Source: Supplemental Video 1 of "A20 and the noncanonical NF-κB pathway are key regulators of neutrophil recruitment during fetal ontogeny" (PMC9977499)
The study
The authors compare fetal and adult neutrophils from humans and mice, looking at gene expression, NF-κB signalling and recruitment to vessel walls.

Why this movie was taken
It is part of an in vivo model of fetal inflammation, in which yolk sac vessels of mouse fetuses of two ages are filmed; this one is E14.5 and its companion is E17.5. Pregnant Lyz2-GFP mice received LPS by injection into the uterus, between two fetuses, 2 h before imaging (dose given as 100 µg in the main text, 100 ng in the movie legend). Neutrophils carry a bright GFP signal, shown here in greyscale. Single panel, intravital fluorescence microscopy of a yolk sac vessel, recorded for about 1 min. No clock is printed and the frame interval is not stated. Scale bar 30 µm.

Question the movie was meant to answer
How do GFP-bright cells behave in a yolk sac vessel at this age after LPS, and how do they interact with the vessel wall, if at all?

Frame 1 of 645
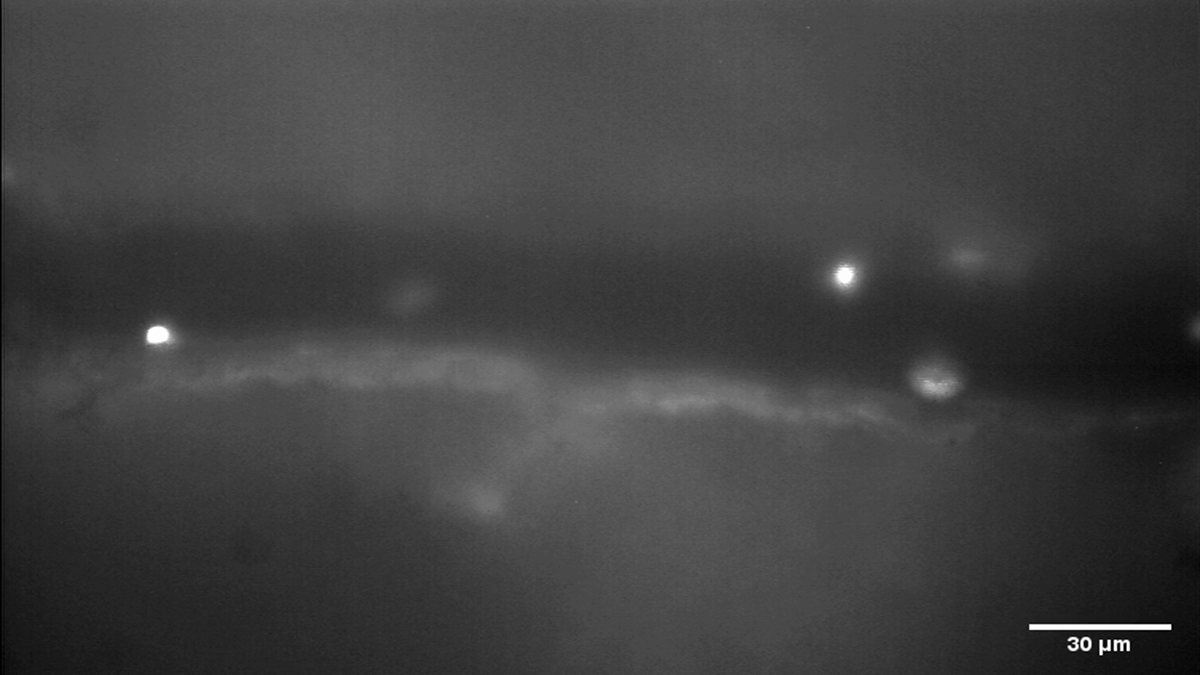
The yolk sac vessel carries fetal blood, and its endothelium decides whether passing leukocytes are caught. In inflamed adult venules, LPS-driven NF-κB signalling makes endothelium display selectins and integrin ligands. Neutrophils then tether, roll on selectins and, once chemokines activate their β2 integrins, arrest and may crawl out. Each step needs a competent neutrophil as well as a receptive wall, and the movie tests whether both are in place at E14.5, when definitive granulopoiesis in the fetal liver is still young.

Two hours after LPS, the vessel holds only a few labelled cells in a lumen roughly 25–30 µm wide, which looks dark because plasma and red cells carry no GFP. Two compact, intensely GFP-bright cells are the best neutrophil candidates: one lies beside the wall, the other out in the lumen. A larger, dimmer cell about 11 µm across sits at the same wall; it could be a monocyte or macrophage, since Lyz2 is also active in those lineages, or a less mature neutrophil. Fainter blurred cells are out of focus. The cells near the wall are rounded, with no obvious spreading, but one frame cannot separate adhesion or rolling from cells simply passing by; that depends on how they move next.

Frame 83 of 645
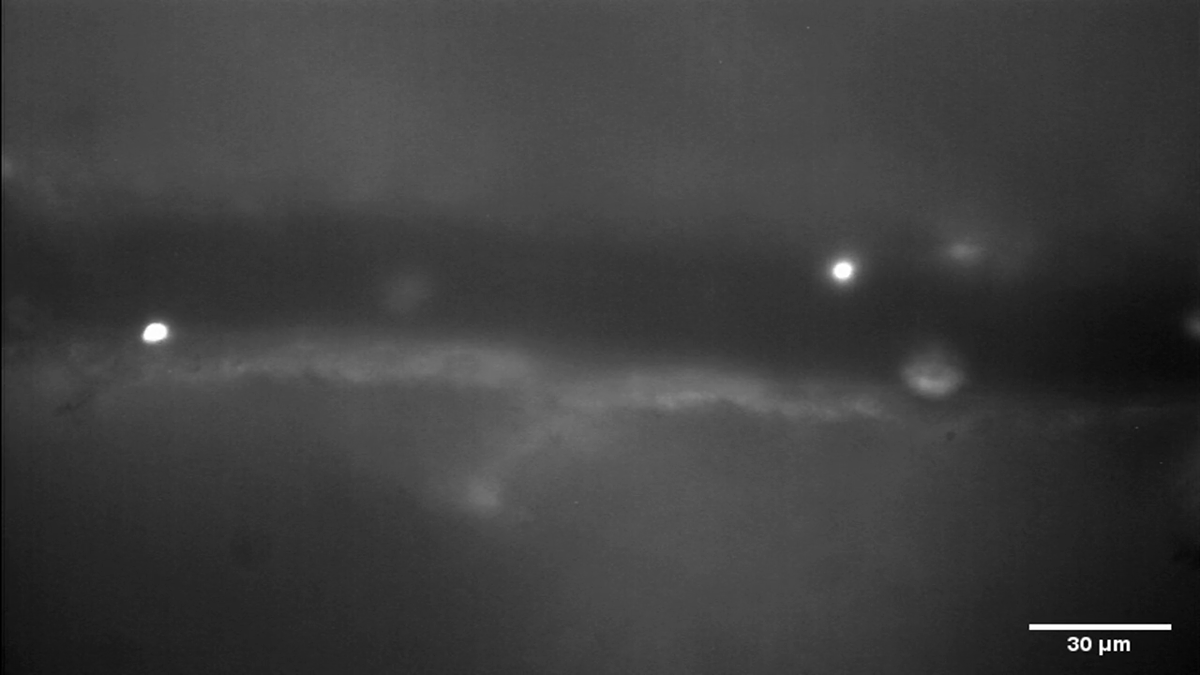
The three labelled cells are being held in place while blood flows past them, which argues against free passage, ordinary rolling or stalled flow. Over this interval, perhaps 8 s if the 645 frames span about a minute, all three keep their positions relative to the wall, and the small shift they make is shared by the surrounding tissue. Even slow rolling, at a few µm/s in adult venules, would have carried them well along the vessel. They stay rounded, with no clear crawling or spreading.

Flow is shown by other labelled cells. One crosses as a streak at frames 9–11, covering about 105 µm in two frames, near 560 µm/s if timing is even, from the compact wall cell toward the large cell. Fainter streaks enter at frames 43 and 75. None is caught. Firm integrin-mediated arrest could therefore explain the held cells, though the bonds are not seen. The cell that seems free in the lumen is probably attached to the near or far wall, since it stays put in this flow and goes in and out of focus oppositely to the large cell.

One correction: the large cell briefly sharpens to a brighter body about 8 µm across, so its size and dimness were partly defocus, and it too may be a neutrophil.

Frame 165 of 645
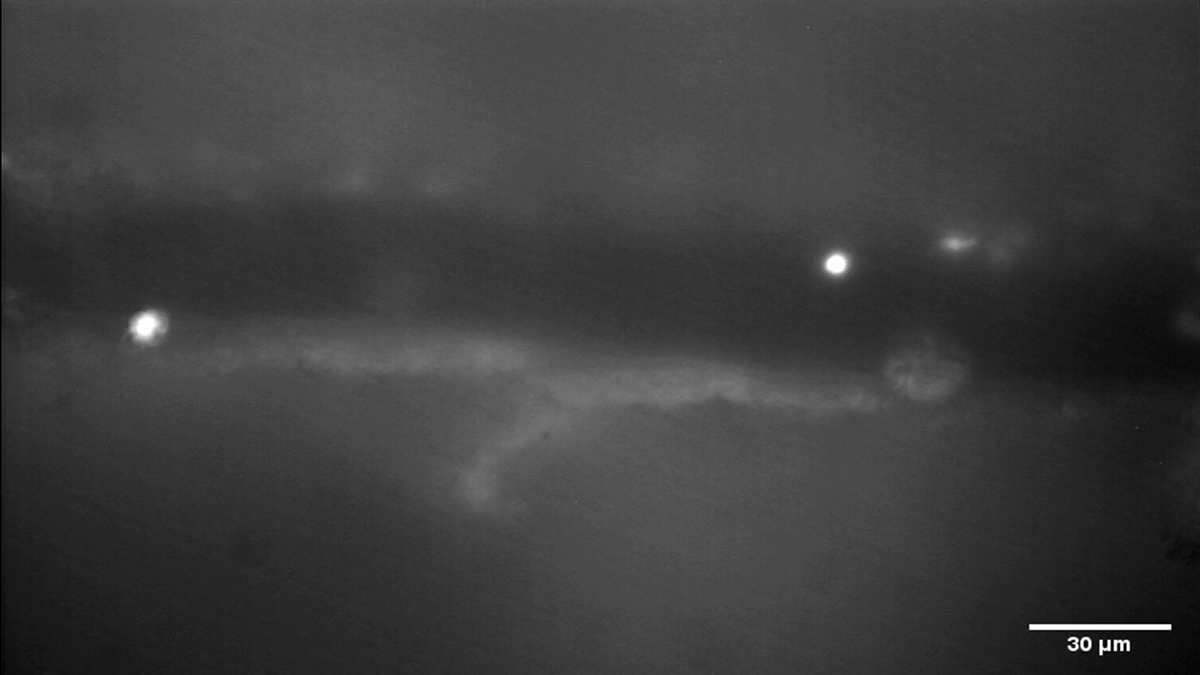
The labelled cells remain held for a second interval, now roughly 15 s in all if the movie spans about a minute. The two compact cells shift only about 2 µm, and nearby tissue drifts the same way, leaving no convincing rolling or crawling along the endothelium. Adult intravital studies often require about 30 s without movement to call a leukocyte adherent, so integrin-mediated arrest is plausible but not established. No labelled traveller clearly crosses in this interval, so flow is not read out again here and capture is not tested; a gap in arrivals is the simplest explanation, since cells streamed past shortly before.

The neutrophil candidate beside the wall looks broader and more ragged, and the large cell becomes a faint ring about 16 µm wide. Both changes are better explained by defocus than by spreading, since the lumen cell stays small and round while the tissue sharpens differently. The cells therefore probably sit at different depths around the vessel. None visibly leaves the vessel.

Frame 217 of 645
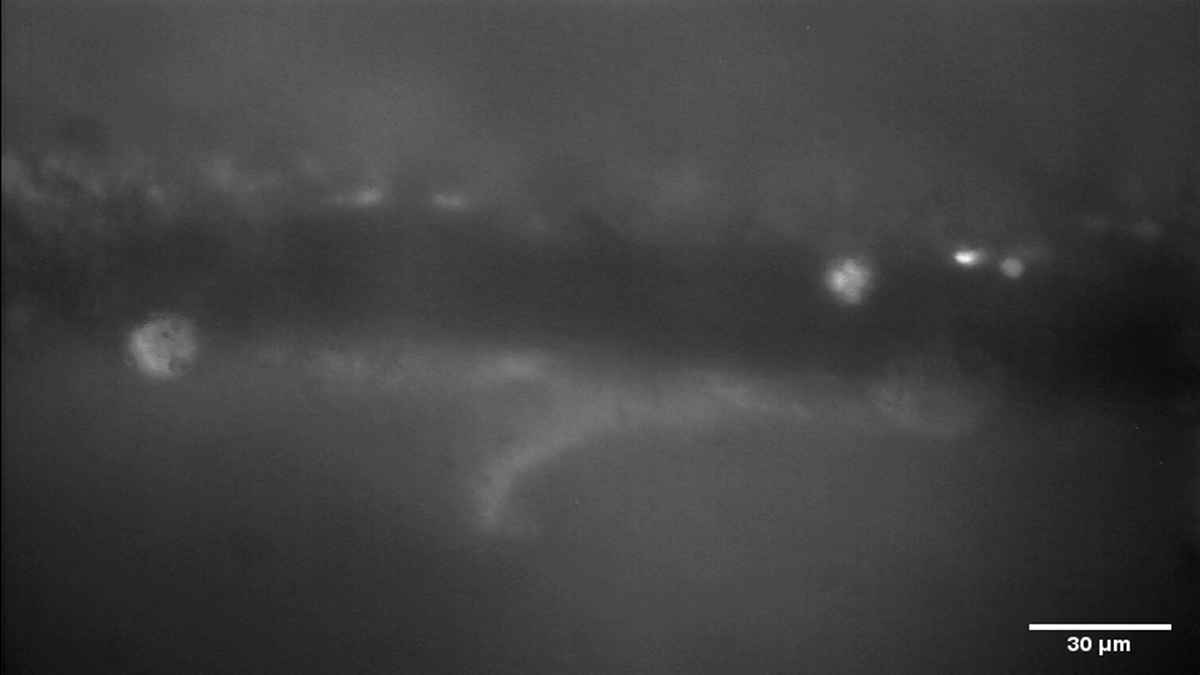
A burst of GFP-bright cells, probably neutrophils, now streams through the vessel and none is caught, so the stationary cells are resisting strong flow. Between frames 197 and 213, about 1.5 s if timing is even, at least three cells pass. The first skims along the wall that carries the compact wall cell and the large cell, covering about 76–80 µm every two frames, roughly 400 µm/s and far faster than rolling. The second comes in on a curved path from beyond the opposite wall and joins the main stream, passing the held lumen cell in projection. This looks like a tributary emptying into the vessel, and would make it a collecting, vein-like channel, although an overlying vessel is possible. The third crosses mid-lumen at about the same speed as the first. All run from the compact wall cell toward the large cell.

The two compact neutrophil candidates remain held for roughly 20 s in all, sharing the tissue's drift of about 3–6 µm. Since a traveller passed close to wall-attached cells without stopping, held cells do not obviously recruit others. Integrin-mediated arrest is the leading guess, but pre-LPS attachment remains possible. Their broadening to about 10–14 µm with dimming fits defocus, not spreading. Small elongated cells along the opposite wall also stay put and could be adherent or perivascular.

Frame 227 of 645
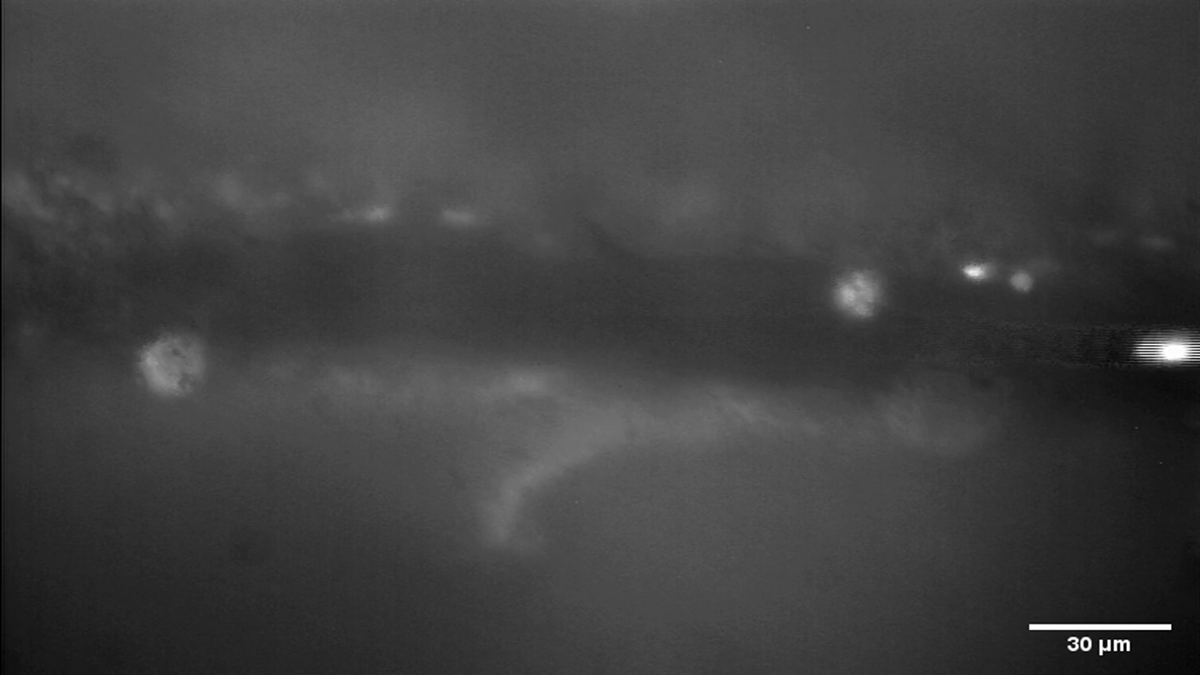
Another GFP-bright cell, probably a neutrophil, crosses the vessel with the blood and is not caught. It enters on the side of the compact wall cell, passes the held lumen cell and is leaving beyond it, in the same direction as the earlier travellers. Its speed hardly varies: it covers about 51–59 µm in every two frames from 219 to 227, close to 300 µm/s if timing is even, well above rolling speeds. A cell held back by selectin bonds would slow or stutter, so nothing suggests contact with endothelium. The steady pace over nearly a second also gives no sign of strong pulsing by the fetal heart at this moment, though sampling this coarse could hide it.

The held cells share only the tissue's 3–4 µm drift, so they resist the flow that carries this cell past. The traveller stays near mid-lumen and may never have touched the endothelium, so one pass cannot show whether fetal neutrophils fail to tether or simply lacked contact.

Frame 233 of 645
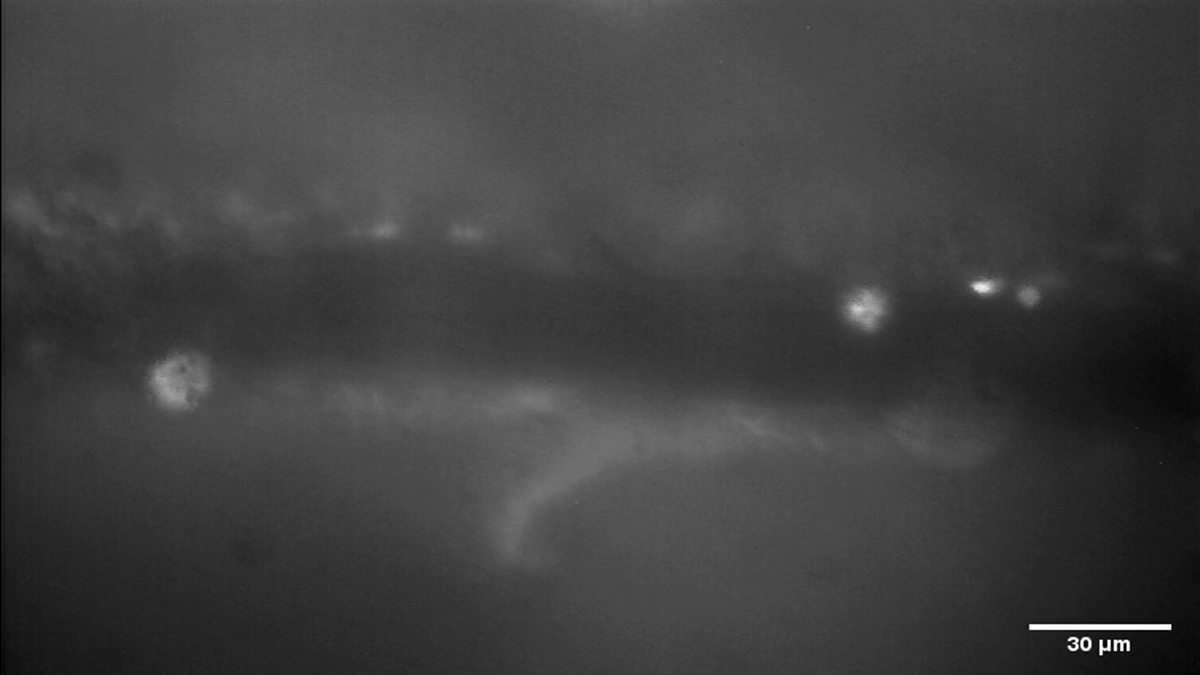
The passing GFP-bright cell, probably a neutrophil, stays in the bloodstream and is gone soon after nearing the downstream edge of the view. At its last speed of about 25 µm per frame it would have left in that time, so nothing suggests a late tether or arrest here. No other labelled cell is seen passing.

The two compact neutrophil candidates remain held. They shift about 4 µm, but the vessel wall and its side branch move with them, and the spacing between the two cells changes by less than 1 µm. That rigid motion probably comes from fetal or maternal movement, not crawling or rolling. The bright elongated cell at the opposite wall and its small round neighbour also keep their places. Their flattened or small outlines fit adherent or perivascular cells, but no change in shape shows active spreading. Half a second is too short to show whether the arrest is integrin-mediated.

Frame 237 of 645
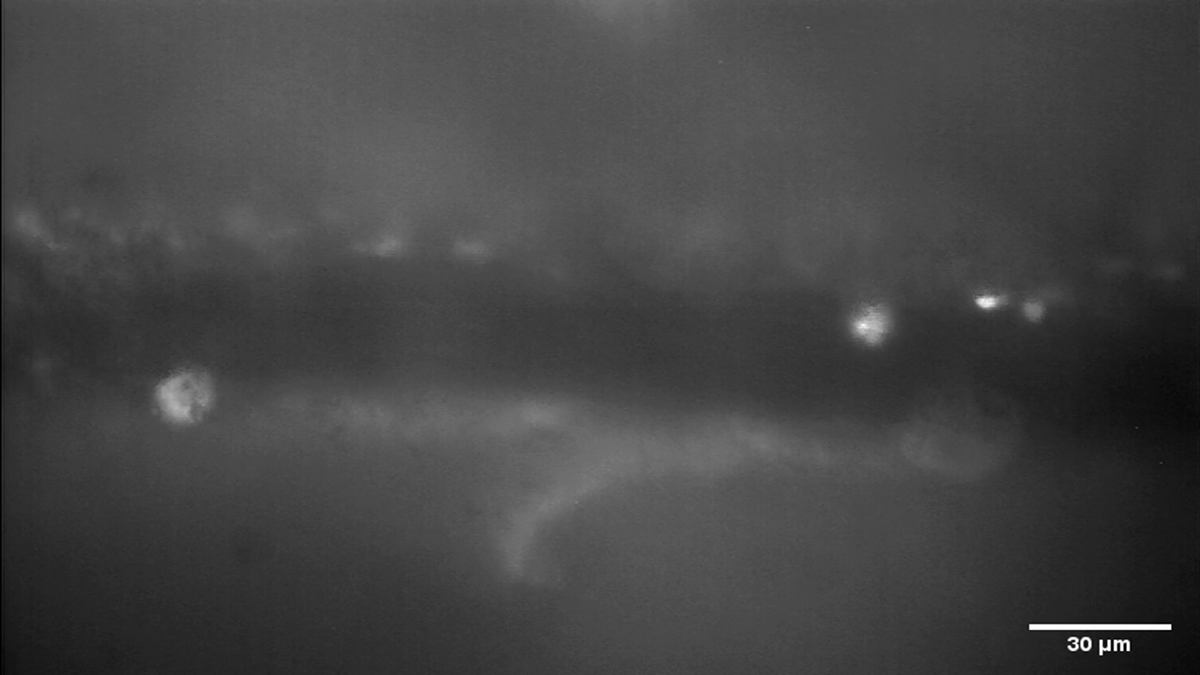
The GFP-bright neutrophil candidates stay held, and this brief interval, about 0.4 s if the frames are evenly timed, adds no new interaction with the endothelium. Both compact cells shift about 3–4 µm, mostly across the vessel rather than downstream. The opposite wall, its small bright cells and the side branch shift with them. The spacing between the two compact cells changes by less than 1 µm, so the whole yolk sac is probably being moved by fetal or maternal motion. Rolling would instead carry a cell along the flow relative to its wall.

The cell seemingly in the lumen looks tighter and brighter while the large cell remains a broad, faint ring, which fits a change in focal depth rather than rounding up or spreading. No labelled cell is seen passing, so there is no new test of capture from the blood. These cells resist displacement, but whether integrins hold them remains unknown.

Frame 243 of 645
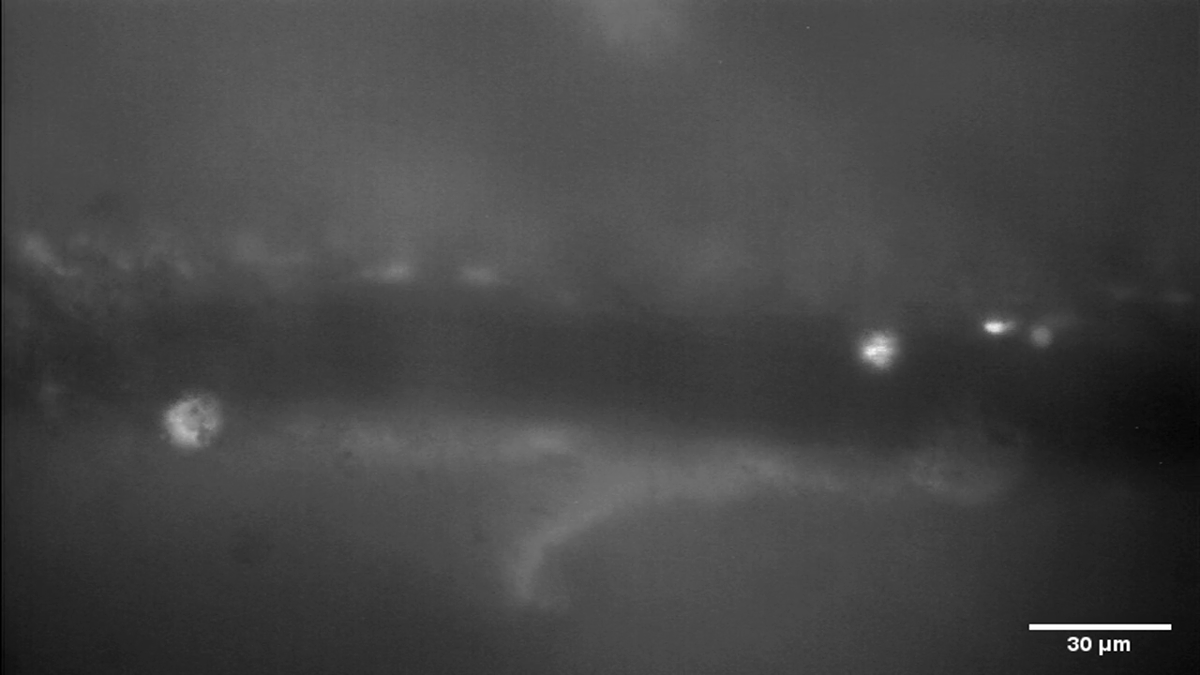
The GFP-bright neutrophil candidates remain fixed to the vessel and are carried along as the tissue moves. Both compact cells shift about 6 µm, mostly across the vessel. The opposite wall, its small bright cells and the side branch move the same distance, and the spacing between the two cells changes by less than 0.5 µm. Most of the shift is over within about three frames, with the largest step between two neighbouring frames, and then it nearly stops. That jerk-and-settle pattern, with no obvious change in lumen width, suggests maternal breathing or fetal movement rather than local vessel pulsation; crawling is far too slow to produce it.

The cell seemingly in the lumen following the wall so closely supports its attachment to the near or far wall. The cells have now been held for roughly 23 s if timing is even, still short of the usual 30 s adhesion criterion. They show no spreading, and no labelled cell is seen passing.

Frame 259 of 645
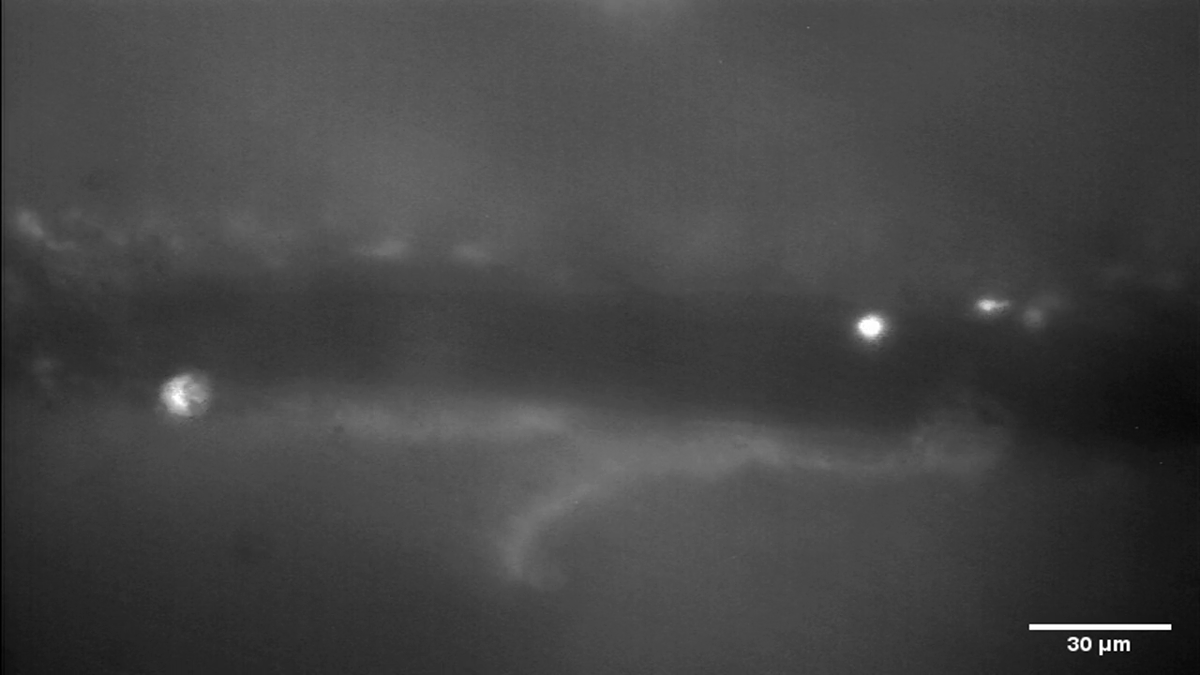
GFP-bright cells, probably neutrophils, keep arriving in the blood, and none is captured. Two pass within about 0.8 s and are in view together at frame 251. The first starts near the opposite wall and covers about 47 µm in two frames, then 70–75 µm in each of the next two steps, speeding from roughly 250 to 400 µm/s as it moves toward mid-lumen and past the held lumen cell in projection. The second follows nearer mid-lumen and covers about 115 µm in two frames, near 600 µm/s. That gradient, slow beside the wall and fast in the middle, is what laminar flow would give. Both run in the earlier travellers' direction, far above rolling, and both are gone by frame 257.

The first cell's path near the wall makes a missed endothelial contact more informative than a mid-lumen pass, though depth is unknown. Nor do the held cells recruit it: adherent adult neutrophils can tether others through L-selectin and PSGL-1, but here nothing accumulates.

The two compact cells stay put for about 24 s in all, sharing the tissue's 5–7 µm shift. The lumen cell's tightening fits refocusing.

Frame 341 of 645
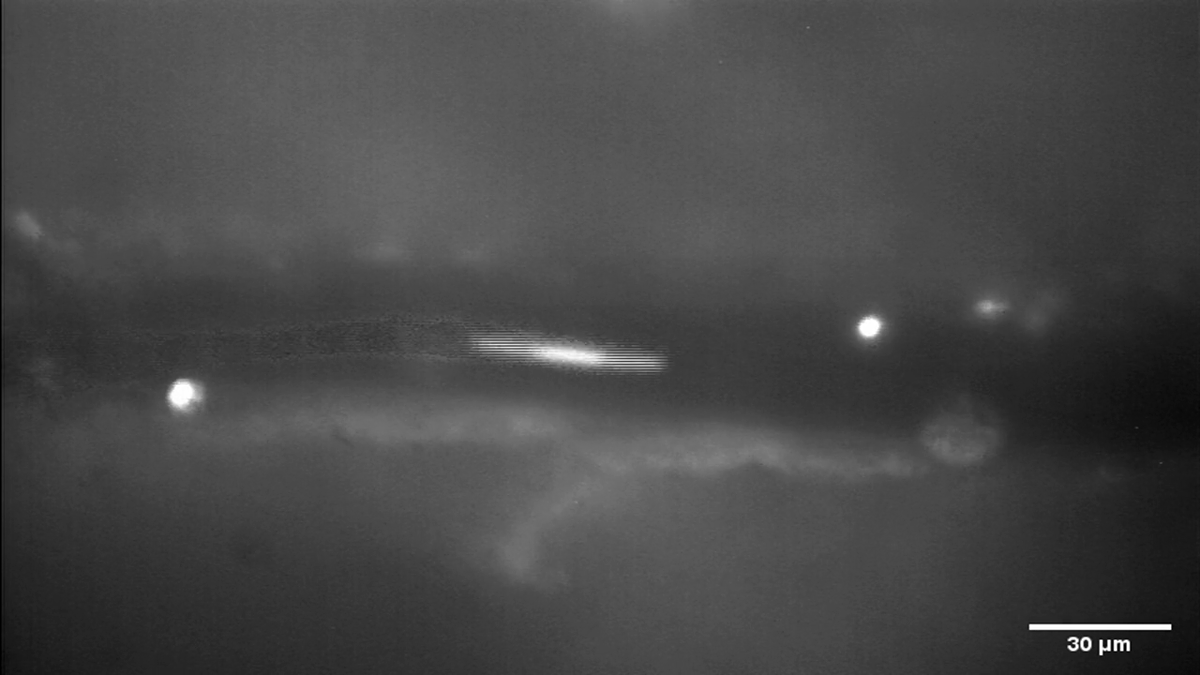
The held neutrophil candidates now meet the usual definition of firm adhesion, if timing is even: about 32 s without rolling. The spacing between the two compact cells varies by only about 2 µm as tissue motion repeatedly shifts the vessel and its focal depth, and returns each time instead of drifting. Such lasting resistance to flow fits integrin-mediated arrest, although attachment before LPS remains possible. All of them stay rounded, without obvious crawling or spreading.

The large cell at the wall proves just as compact, about 5–6 µm across, when it comes into focus and the others blur. My earlier sizes for it were therefore inflated by defocus, and it is a fair neutrophil candidate too. A fainter labelled cell in the lumen also keeps its place whenever it is visible, so it probably sits on the near or far wall.

Blood still flows past. A labelled cell streaks by the compact wall cell at frame 323 without stopping, and another enters at frame 339 and crosses mid-lumen at 341, having covered about 105 µm in two frames, or roughly 570 µm/s. No new cell has visibly joined those held.

